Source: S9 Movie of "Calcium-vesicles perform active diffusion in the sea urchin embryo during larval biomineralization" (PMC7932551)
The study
The authors use lattice light-sheet microscopy and automated 3D segmentation and tracking (LEVER software) to measure calcium-bearing vesicles in skeleton-forming and ectodermal cells of live gastrula-stage sea urchin embryos (Lytechinus variegatus), with or without the VEGFR inhibitor axitinib.

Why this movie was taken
It is an example of the vesicle tracking. Live embryos are held in low-melting agarose. Green is calcein, marking calcium; white/grey is FM4-64, marking cell membranes. One panel shows a 3D volume projected from a fixed viewpoint. Wire meshes are the computed vesicle outlines; the movie focuses on four vesicles with coloured meshes and identity numbers (101, 370, 382 and 1462 in the last frame), and coloured tails trace their previous centroids. The counter at upper left reads 4 in the first and 60 in the last usable frame, probably frame number. Tracked datasets had about 6 s between frames; this movie's exact interval, treatment and cell type are not stated. No scale bar is visible.

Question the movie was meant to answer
Can individual vesicles be identified and followed over time, and what kind of motion do they show?

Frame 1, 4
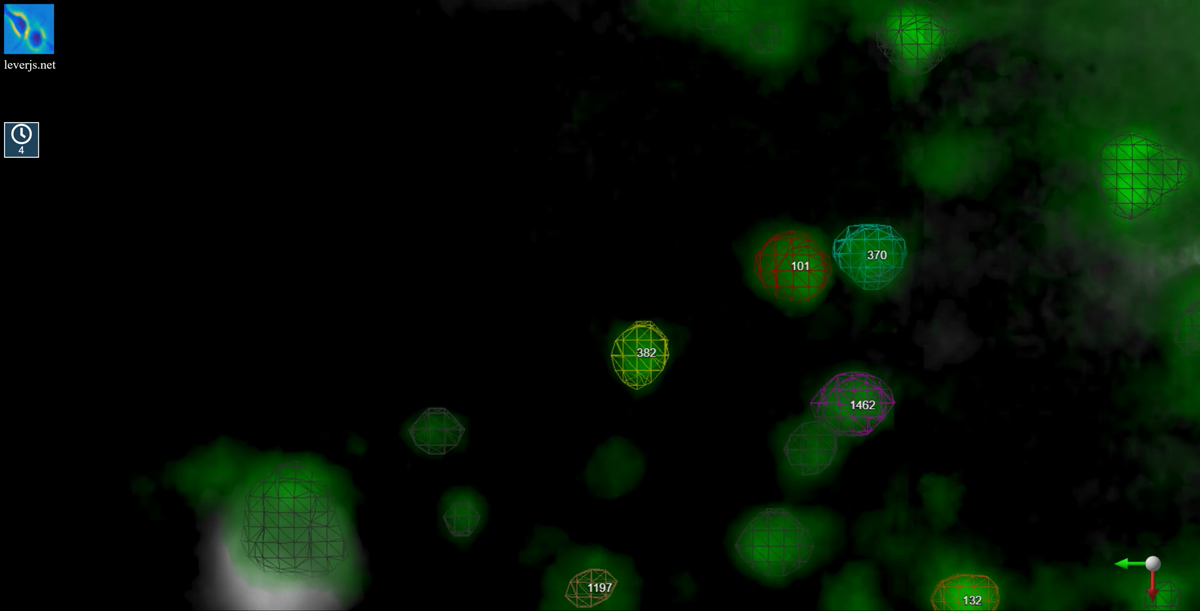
These are calcium-bearing vesicles inside cells of a living sea urchin gastrula, the compartments thought to supply mineral for the larval skeleton. In other work, skeletogenic cells take up seawater calcium, partly by endocytosis, concentrate it in vesicles, often as amorphous calcium carbonate, and deliver it to the growing calcite spicule under VEGF control. Ectodermal cells carry calcein-positive vesicles too, so calcein alone does not tell us which cell type this is. Calcein enters with fluid and binds calcium, but its brightness is not a direct measure of mineral content. The tracking asks whether a vesicle keeps its identity and whether it travels toward a target, as in motor-driven delivery, or wanders within the cytoplasm.

At this moment the vesicles form a scattered population of separate, rounded compartments that differ in size and calcein signal. Vesicle 382 stands alone, while 101 lies beside 370 and 1462 abuts an unnumbered neighbour; in a projection, such pairs may be at different depths, so contact or fusion cannot be inferred. A much larger calcein-rich body lies against strong FM4-64 membrane signal, perhaps a vesicle cluster or part of a cell edge. Membrane label does not outline a cell around the four vesicles, and no tails yet reveal their motion.

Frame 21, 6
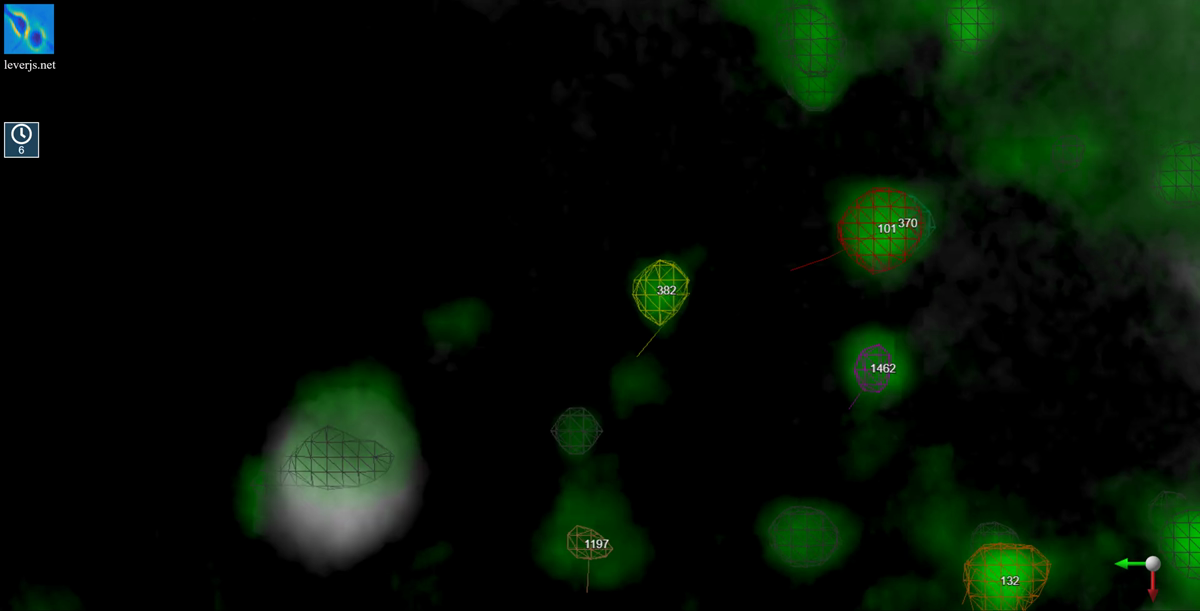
The vesicles are mobile, and their motion combines a shared shift with movements of their own. Between clocks 4 and 5, all four followed vesicles, 1197, 132 and the large body move in broadly the same direction, so the cell or embryo was probably shifting and carrying its contents along. Individual motion then stands out: 382 turns partly back sideways and 370 and 1462 nearly stop, while 101 keeps going until it overlaps 370. This could be cytoplasmic jostling or brief motor pulls; two steps cannot separate them.

The overlap of 101 and 370 is not evidence of fusion, since both identities persist and one may lie behind the other. Vesicle 1462 keeps a rounded calcein signal while its mesh shrinks, so that change does not show loss of calcium.

The large body now appears as a rounded, FM4-64-rich structure capped by calcein, making my earlier "cell edge" reading less likely; it may be a large endocytic compartment.

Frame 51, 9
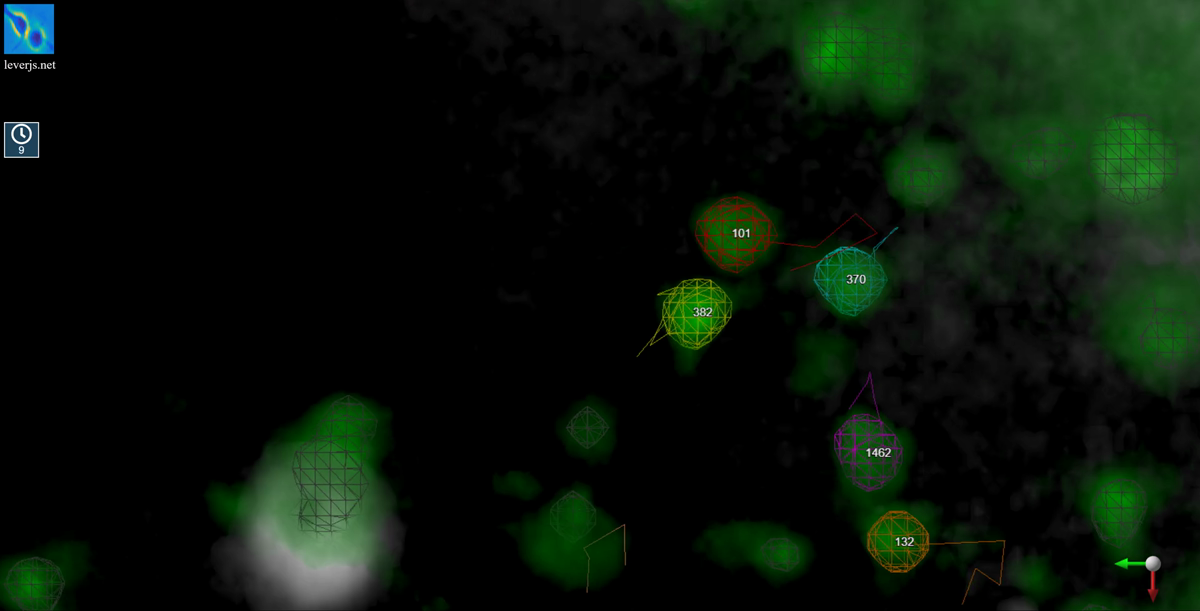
Vesicles 101 and 370 separate again, so their earlier overlap was a crossing or brief contact rather than fusion. Vesicle 101 turns back and takes progressively longer steps away from 370, ending close to 382, while 370 shifts only modestly. The longest of those steps is the least certain: a second calcein lobe emerges beside 101 on that side at clocks 7–8, outlined but unnumbered, and only one vesicle is seen there at clock 9, so the two may have merged in projection or exchanged identity.

The vesicles also behave differently from one another. Vesicle 382 zigzags with little net gain, whereas 1462 keeps moving the same way, toward 132, in similar-sized steps. Between clocks 7 and 8 several vesicles and the large body share a component of motion, but between 8 and 9 vesicles 101 and 382 move in nearly opposite directions. Most others, including 132 and the large body, go with 101, so 382 is the exception. Short motor-driven runs are plausible for 1462 and perhaps 101, and cytoplasmic jostling for 382, but three steps cannot establish either, and no common target is evident.

The mesh of 1462 has enlarged again, confirming that its shrinkage was a matter of outlining. Vesicle 1197 loses its number although calcein-positive material persists there, so its track may have been interrupted rather than its calcium released.

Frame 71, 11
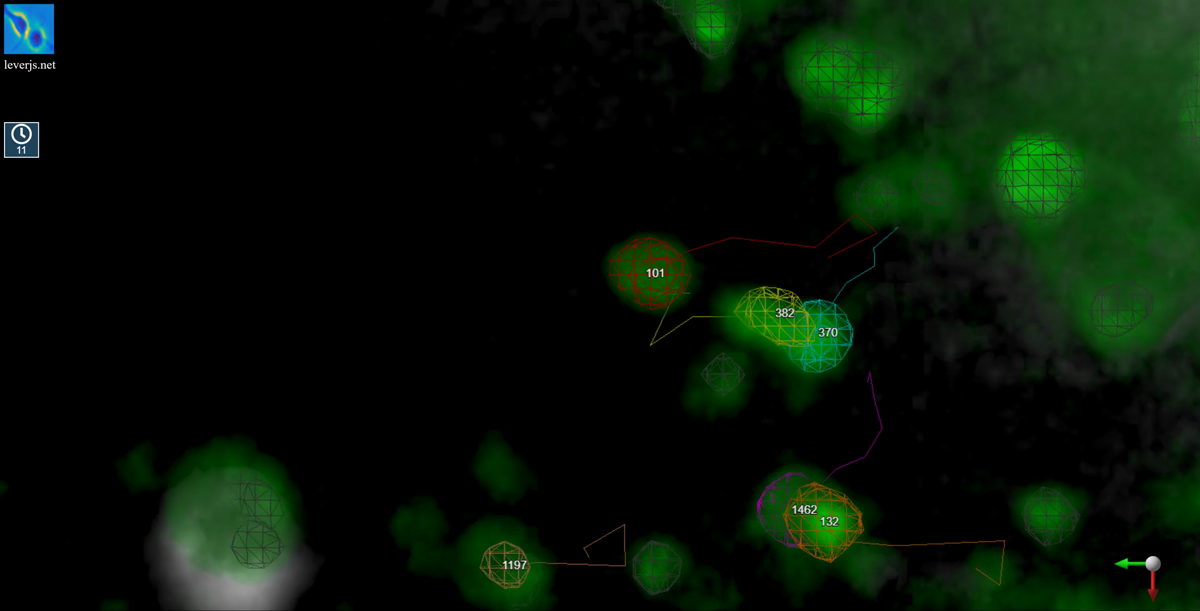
Most vesicles are being carried along together: 101, 1462, 132, 1197 and the large FM4-64-rich body all keep a sideways component in the same direction, probably from movement of the cell or embryo. Vesicle 370 shares it to clock 10, then stalls. Vesicle 382 travels against that flow, taking successive steps away from 101 until it overlaps the stalled 370. My earlier jostling explanation for 382 therefore looks weaker, and 101's long run, which largely follows the shared direction, is weaker evidence for a motor. A short motor-driven run or local cytoplasmic flow could move 382, but its earlier zigzag argues against steady delivery to one target.

Vesicle 1462 takes a longer step and overlaps 132. In both pairs the calcein signals merge in projection while separate meshes and identities persist, so the vesicles may be touching or merely aligned in depth; fusion is not shown. Vesicle 382's mesh becomes elongated and covers only the part of a longer calcein signal nearest 370, so its last step may be partly a matter of outlining.

Vesicle 1197 regains its number, supporting an interrupted track rather than calcium loss.

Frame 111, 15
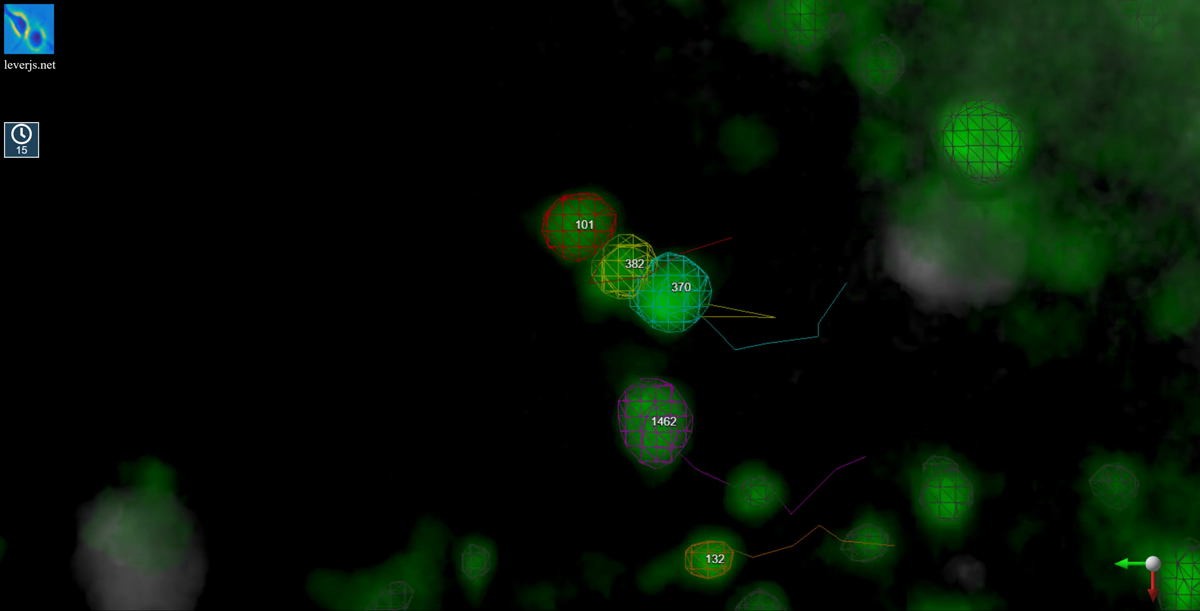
Vesicle 382 gives up its run against the shared drift and is carried back along with 370. The two stay close for four steps, so they probably ride the same cytoplasmic flow or cell movement, though a tether is possible. Because the reversal is so quick, my suggestion that 382 might be on a motor-driven run is weaker, and back-and-forth movement superimposed on drift fits better.

Vesicle 1462 pulls clear of 132 while both keep their calcein signals, so that overlap was not fusion. It then moves much as 370 does, while 132 diverges.

Vesicle 101 now breaks from the group, jumping sideways and partly backward between clocks 12 and 13. Its calcein signal shrinks with its mesh, then recovers by clock 15 as 382 draws near. Movement in depth could explain this better than calcium release, but a mistaken identity link at the jump remains possible.

A second FM4-64-rich body with calcein becomes visible, so the first is not unique. No common delivery target emerges.

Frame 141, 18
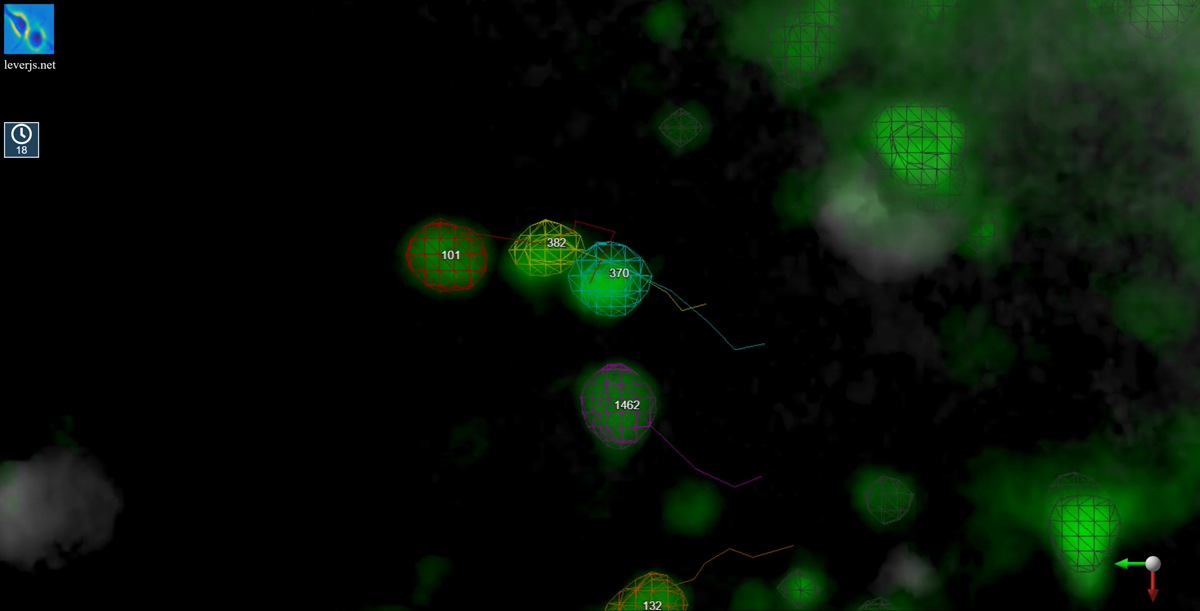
Vesicle 101 outruns the material around it. Vesicles 370, 382 and 132 and the large FM4-64-rich body shift by broadly similar amounts in the shared direction, probably carried by cell or embryo movement, but 101 travels about twice as far as the other vesicles. It first overlaps 382, then takes one long step away and a shorter one, each vesicle keeping its own calcein signal, so this was another pass without evidence of fusion. A brief motor-driven run or local flow could explain the extra travel; the uneven steps do not show sustained transport.

Vesicles 370 and 382 stay together until clock 17, then spread apart as 370 moves partly back. A rigid tether now looks less likely than transient shared drift. Vesicle 1462 jumps toward 370, then settles back, another reversal rather than delivery.

The large body loses almost all of its calcein cap by clock 16 and is then carried partly out of view, still rich in FM4-64; turning could hide the cap as easily as calcium loss could remove it. The second FM4-64-rich body keeps a bright calcein-positive vesicle close against it, again with no proof that the two belong together.

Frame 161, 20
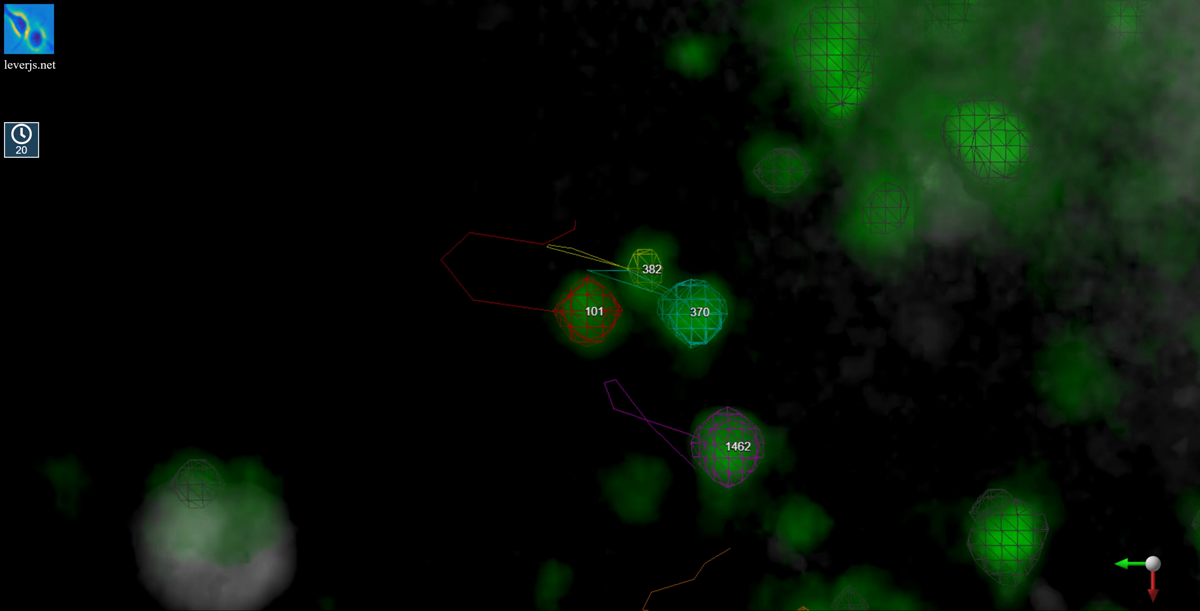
The whole field reverses. All four followed vesicles, 132 and both FM4-64-rich bodies shift back against their earlier shared direction, so the cell or embryo probably rocked back and carried its contents with it. The ciliated embryo straining in its agarose could do this, but that is a guess.

The return is uneven, so it is not simply a rigid translation. Vesicles 370, 382 and 1462 take a large step and then a smaller one. Vesicle 101 lags, moving partly sideways, then takes the longest step of the four and ends near 370 and 382. The large FM4-64-rich body also moves far in that step, about as far as 101, so local flow, deformation or slight rotation fits 101's return at least as well as a motor. Its earlier lead now looks like an excursion rather than delivery.

Vesicle 382's mesh shrinks while calcein persists around it, so calcium release is not shown. Calcein reappears on the large body as it comes back fully into view, so its near-absence was temporary; turning or depth explains this better than loss of calcium.

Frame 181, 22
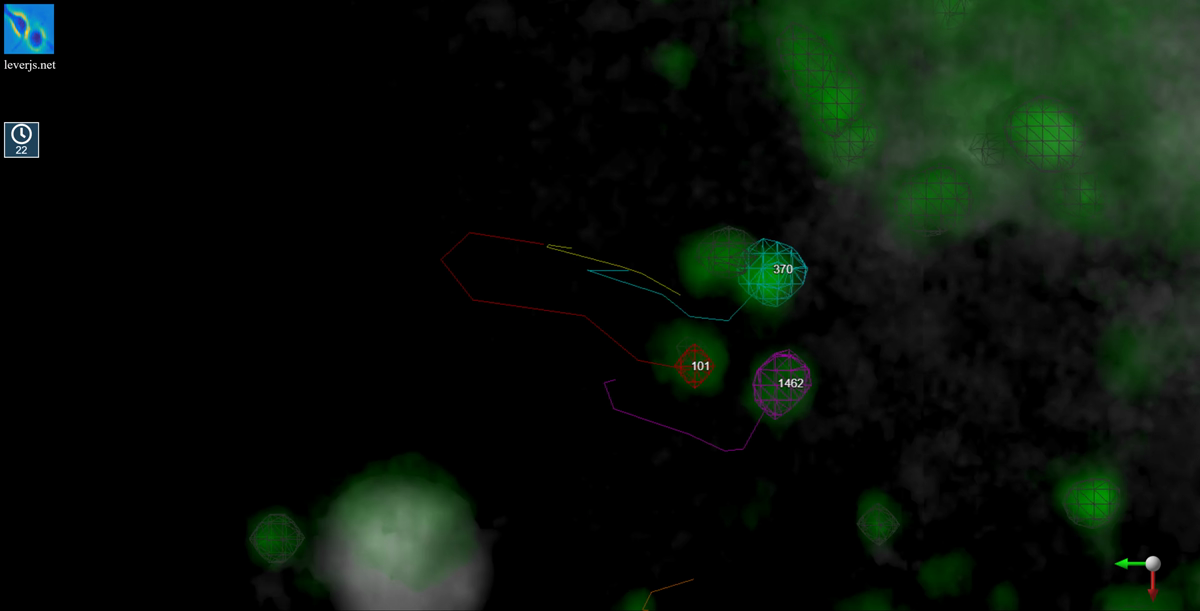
The reverse drift continues, so this is longer-lasting movement of the cell or embryo than a single brief rock. Vesicles 101, 370 and 1462, the large FM4-64-rich body and the calcein beside the second one all advance in the same general direction. In that direction the large body moves about twice as far per step as 101 and 370, and three or more times as far as 1462, so rigid sliding fits poorly; rotation, shear or local flow would fit better, and the changing calcein cap on that body is consistent with turning.

Between clocks 21 and 22, 370 and 1462 swerve sideways together while 101 keeps nearly straight. That difference could reflect depth within a turning cell or independent motion; it does not require a motor.

Vesicle 382 loses its number, but calcein with an unnumbered mesh persists beside 370 and moves much as 370 does. Its track was probably broken; fusion or calcium release is not shown. The mesh of 101 shrinks inside a persistent calcein signal, so that too is no evidence of calcium loss.

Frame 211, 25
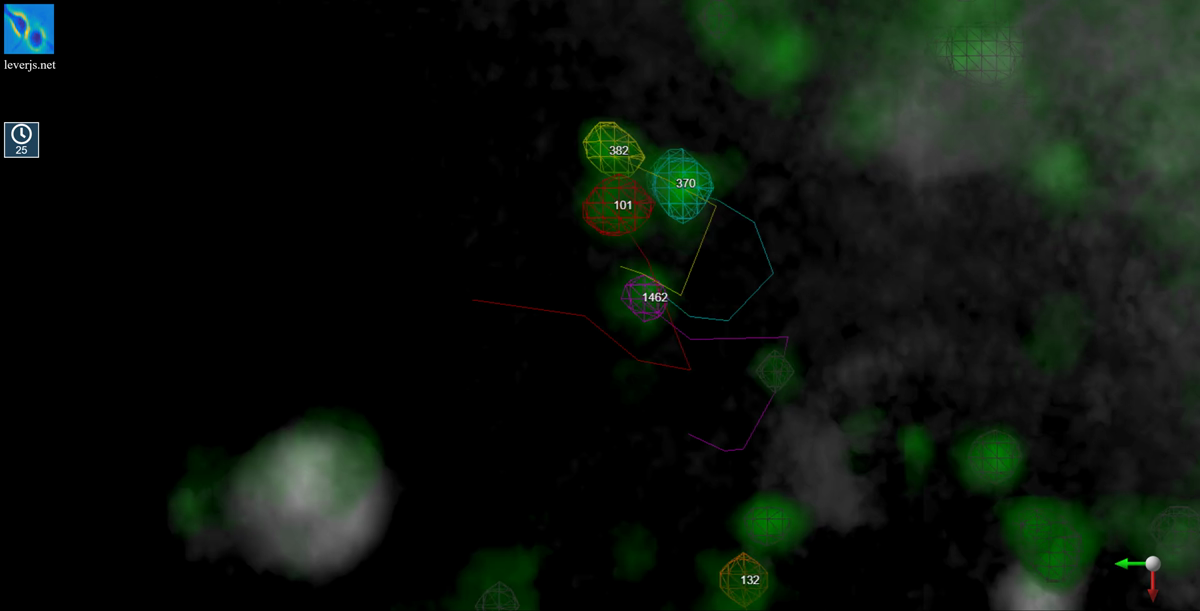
The shared movement turns a corner and doubles back. From clock 22 to 23, vesicles 370 and 1462 and the FM4-64-rich body all shift sideways; from 23 to 25 they move against their earlier sideways-swerving drift's forward direction. Distant calcein-positive vesicles shift back as well, so the 370 and 1462 swerve I noted earlier was probably the start of a field-wide turn. Rocking of the cell or embryo explains this better than separate motors.

Individual motion remains on top of it. Vesicle 1462 takes one large backward step at clock 24, while 370 advances in smaller, similar steps. Vesicle 101 travels nearly twice as far sideways as 370 and ends against 382, but both keep their own calcein signal, so fusion is not shown.

Vesicle 382 regains its number, supporting a broken track rather than fusion or release. Vesicle 101 loses its number at clock 23, when an unnumbered calcein signal lies along its inferred path, then returns with a larger mesh. Its identity is plausible, but that step was not directly tracked.

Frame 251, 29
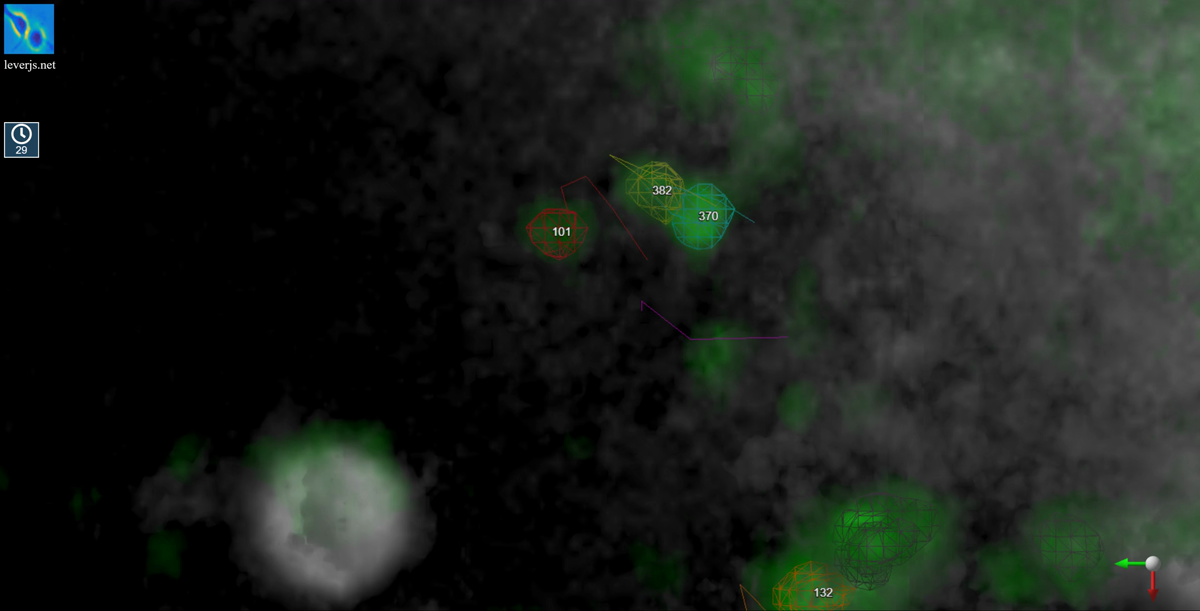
The field reverses again, with vesicles riding it unequally. From clock 25 to 26, vesicles 101 and 370 and the calcein at 1462's place all shift the same way sideways. From 26 to 28, vesicle 370 and 1462's calcein turn back, the large FM4-64-rich body following mainly in the last step. Vesicle 101 keeps its first direction one step longer and opens a lasting gap from 370. Slower response to cytoplasmic flow, or a brief pull of its own, could explain this.

Vesicle 382 loses its number beside 101, then returns between 101 and 370 at clock 28. One calcein signal may have hidden another, so 101 and 382 could have been swapped, and 101's separation is less secure. Vesicle 1462 loses its number although calcein lies near its expected path, so release is not shown.

By clock 29, FM4-64 haze rises field-wide and dims calcein contrast. The large body looks rim-bright with calcein along one side, but its jagged inner edge may be a rendering effect, so a hollow interior is unproven.

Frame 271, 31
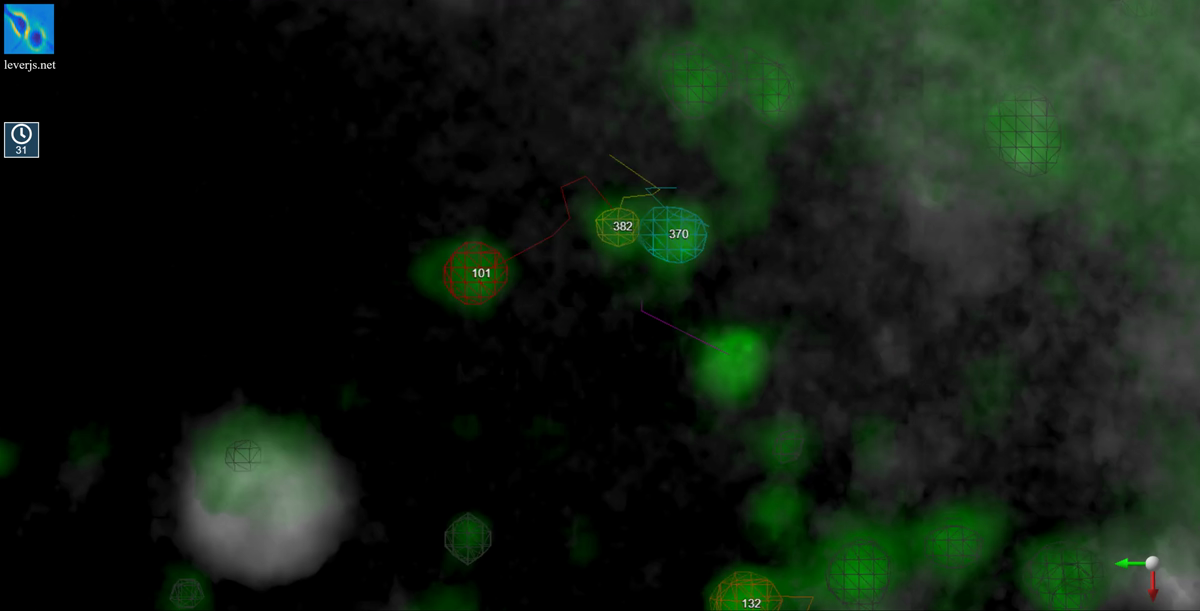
Vesicle 101 leaves 370 further behind, but much of that travel now looks passive. Vesicle 132 and the large FM4-64-rich body, though far apart, move almost as far in much the same direction, with a long step followed by a shorter one. This weakens my suggestion that 101 was pulled on its own. The motion is not rigid: 370 and 382 move less at first, then turn partly sideways together, while the calcein at 1462's place ends close to where it began. Shear, rotation or separate cells at different depths could produce such differences.

Vesicle 1462 regains its number at clock 30 and loses it at 31 while its calcein is at its brightest, so its track broke without calcium loss. Many vesicles brighten as the haze thins, making improved contrast likelier than calcium loading.

Calcein now spreads across the large body's face and the jagged inner edge is gone, so a hollow interior looks less likely; turning or depth could explain the shifting cap.

